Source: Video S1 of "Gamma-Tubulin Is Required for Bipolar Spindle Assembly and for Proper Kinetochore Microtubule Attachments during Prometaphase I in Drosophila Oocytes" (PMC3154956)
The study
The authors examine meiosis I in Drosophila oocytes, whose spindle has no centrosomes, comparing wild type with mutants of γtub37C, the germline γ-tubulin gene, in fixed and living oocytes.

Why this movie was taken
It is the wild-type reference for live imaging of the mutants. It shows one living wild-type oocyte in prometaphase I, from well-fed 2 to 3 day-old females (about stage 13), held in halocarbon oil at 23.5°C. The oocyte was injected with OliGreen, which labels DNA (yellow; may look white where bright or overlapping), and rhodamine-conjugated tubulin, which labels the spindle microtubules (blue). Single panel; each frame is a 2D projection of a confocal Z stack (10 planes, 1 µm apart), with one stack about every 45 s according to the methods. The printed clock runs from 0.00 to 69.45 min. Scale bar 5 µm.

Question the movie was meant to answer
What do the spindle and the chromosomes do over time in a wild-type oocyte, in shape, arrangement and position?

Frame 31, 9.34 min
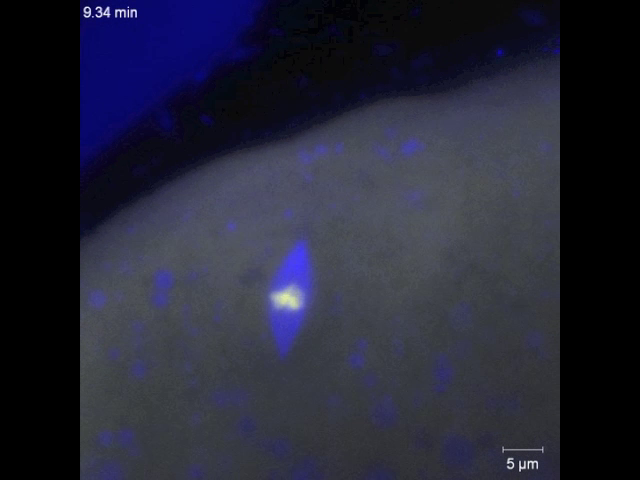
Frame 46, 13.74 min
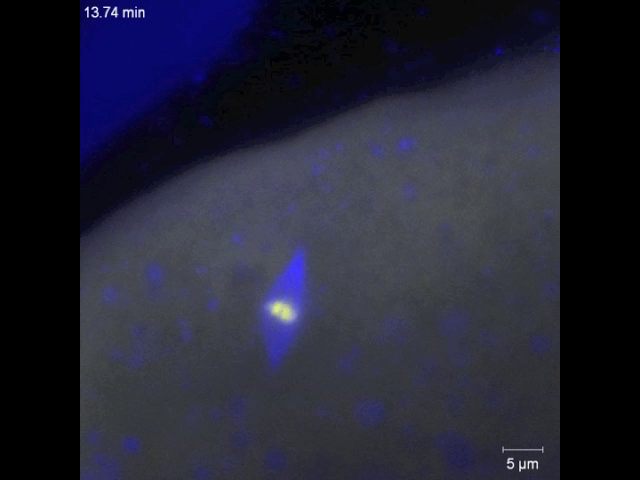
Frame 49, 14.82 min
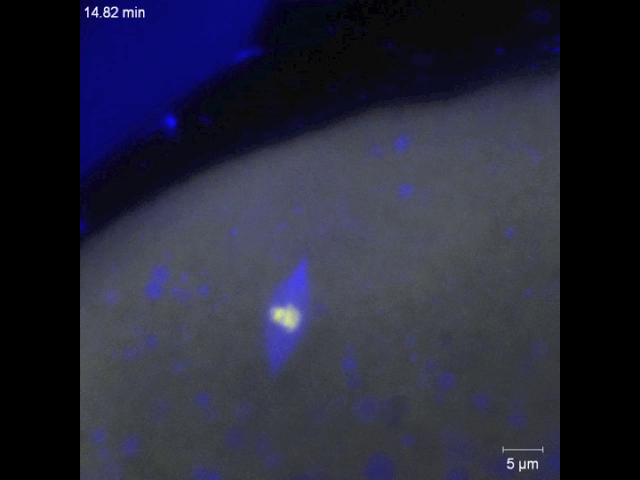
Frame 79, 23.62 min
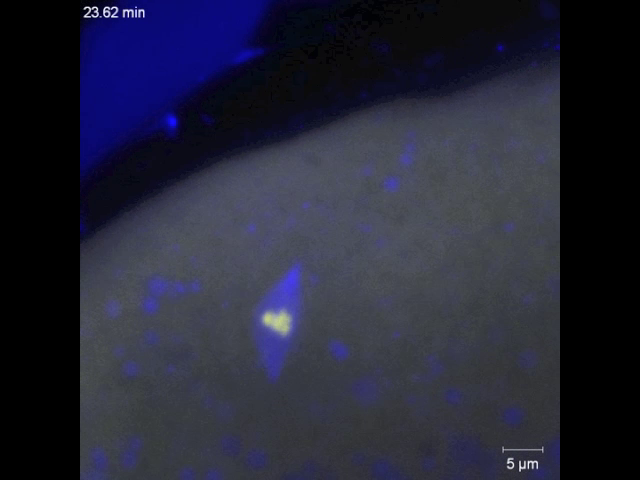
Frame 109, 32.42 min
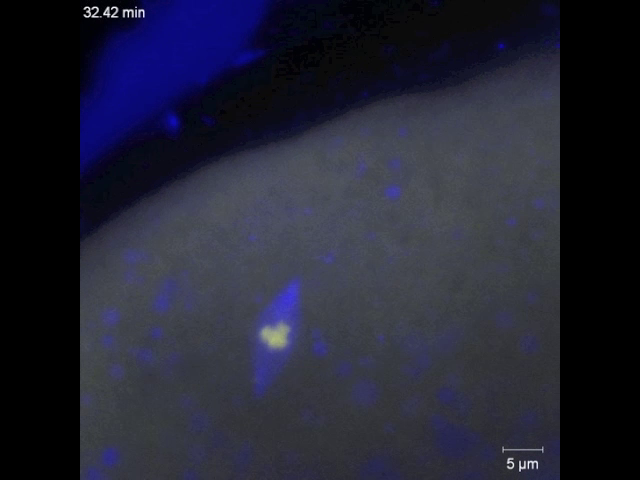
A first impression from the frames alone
The spindle travels nearly along its own long axis, inner pole leading, away from the cortex. Frames show: the chromosomes move about 12 to 13 µm in projection, about 10 µm of it directly away from the cortex, while the oocyte edge and features outside the oocyte stay nearly fixed. Between the first and last frames the path leans about as much as the spindle axis, so the spindle moves end-on rather than sideways, and faster in the first 24 min than later. Established: in mouse oocytes the meiotic spindle also migrates pole-first along its axis, but toward the cortex and driven by actin. The Drosophila meiosis I spindle is usually described as lying near the surface, often parallel to it. Inference: an axial force may act here, such as pulling at the inner pole, pushing behind the cortex-side pole, or loss of a cortical tether. Alternatives are lower drag along the axis in a weak flow, or a response to injection or flattening under oil. The background does not explain the inward movement or its alignment with the axis.

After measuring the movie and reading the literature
Fly spindle called stable drifts inward, one cell
In the one normal fly egg cell shown (1 of 1), the chromosome-dividing spindle kept its shape but moved about 11 µm inward in an hour while the granules around it showed no matching flow; the move was end-on only on average, and its cause is untested.

First the limits. This is one wild-type oocyte (1 of 1), injected and seen in 2D projection. No second wild-type cell, 3D path, uninjected control or motor or actin disruption is available, and the one test of axial guidance that could be run came out against it.

What is seen: Video S1 is the paper's example of a stable wild-type meiosis I spindle. Its shape is stable: length 12.9–15.4 µm, chromosomes within 0.3 µm of the middle. Its position is not. From frame 10 to 235 the chromosomes travel 11.3 µm (about 10.7 µm without the step at the frame-49 jump), and over the movie the distance to the oocyte edge grows from 16 to 26 µm. Both poles move with them; the edge estimate shifts by about 1 µm at most.

The surrounding granules are a control for flow, stage drift and rolling. Between successive images their typical displacement is near zero, also within 12 µm of the spindle, and the method recovers the spindle's drift when it is added artificially. Granules diffuse; the far larger spindle moves persistently. Flow as the main cause is unlikely. It is not perfect: near the spindle the test is noisy at long lags, a small early sideways component may be shared, and distant granules drift slightly late on.

End-on travel holds only as an average. The mean path differs from the axis by -4° (95% -20 to +11°) and lies 33° off the perpendicular to the edge. But as the axis turns, the path does not follow: block correlations are -0.24 to -0.79, from few blocks. Fluctuations favour one direction, but a fixed image direction fits as well as the axis, which is 10–35° off the best one. Two similar directions in one cell may be coincidence.

Speed was about 0.2 µm/min at first, 0.43 µm/min to frame 49 and then about 0.12 µm/min. The change coincides with an image jump, and the early rise argues against a simple decaying response to injection. Weak anchoring is my preferred cause, but it is untested.

The two trackable mutant movies do not repeat it (0 of 2): in S2 the chromosomes move toward the edge, and in S3 early movement is shared with granule flow.

The paper calls wild-type spindles 'typically' fairly stationary and suggests anchoring defects in mutants; Figure 4 shows only a mutant. Related papers opened do not describe this drift in the passages read.

Verdict: a real displacement in a published reference cell, unreported in the passages read; no evidence for axial guidance.

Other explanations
1. Active axial force at a pole, about 12%. For: path-axis difference -4°, path off the cortical normal, axial steps positive in 72%. Against: path does not follow axis rotation; a fixed direction fits fluctuations equally well; one cell.
2. Anisotropic drag turning an oblique force into end-on motion, about 10%. For: elongated body, anisotropic fluctuations. Against: preferred direction 10–35° off the axis; still needs a force.
3. Unlabelled cytoskeletal or cortical network carrying the spindle but not the granules, about 15%. For: would explain motion past granules. Against: nothing visible; untestable here.
4. Bulk flow, stage drift or oocyte rolling, about 8%. For: small early sideways component and late far-granule drift resemble part of the motion; nearest granules are few and noisy at long lags. Against: no matching flow at lags 1–2, working positive control, edge moves about 1 µm at most.
5. Projection, tilt or refocus, about 5% for the whole effect. For: 0.85 µm falls on the frame-49 jump and the speed changes there; upper/lower half intensity ratio rises from about 1.5 (0.9 in the first image) to 2.2, suggesting tilt or depth motion. Against: both poles and the chromosomes move about 11 µm with length nearly constant.

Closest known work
Nearest: PMC3154956 (source, opened in passages). Same: spindle displacement in live prometaphase I oocytes, with cortical anchoring proposed. Differs: described for γtub37C mutants, with wild type called stationary and no drift measured. What is left as new is only the measured drift of the published wild-type reference cell past its granules.
PMC2615114 (opened in passages): same group's live method; chromosomes moving on the spindle; no whole-spindle migration in the passages retrieved.
PMC10807755 (opened in passages): Drosophila MI spindle parallel to the cortex, its position needing actin, perpendicular after egg activation; no inward travel in passages.
PMC3681601 (opened in passages): wild-type chromosomes move up to 8 µm along the spindle axis; movement within the spindle.
PMC3022845, PMC5626551 (opened in passages): no such migration in passages.
PMC6959240 (opened in passages): mouse MI spindle pushed by actin in the leading-pole direction from central to subcortical; mechanism tested there, not here.
PMC12475937, PMC13692239 (abstract openings only): C. elegans spindle moved outward by inward organelle transport.

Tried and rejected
First segmentation lost the faint inner half late; replaced by an axis-profile fit checked by eye. Region cross-correlation gave an inconsistent positive control and crashed; replaced by pair displacement with a working control. Lag-8 granule peaks within 12 and early within 21 µm disagree with their controls and were not used. First S2 edge fit failed, redone. S4 tracking jumped off target. Possible outward motion of granules within 8 µm later (about -0.9 to -1.05 px/step) is weak, confounded by the moving mask and not confirmed by the pair test. Two statements of my first draft were wrong or too strong and are withdrawn: that S2 granules are shown to be at rest, and that movement was fastest at the first images. Measurements it called 'from frame 7' start at frame 10.

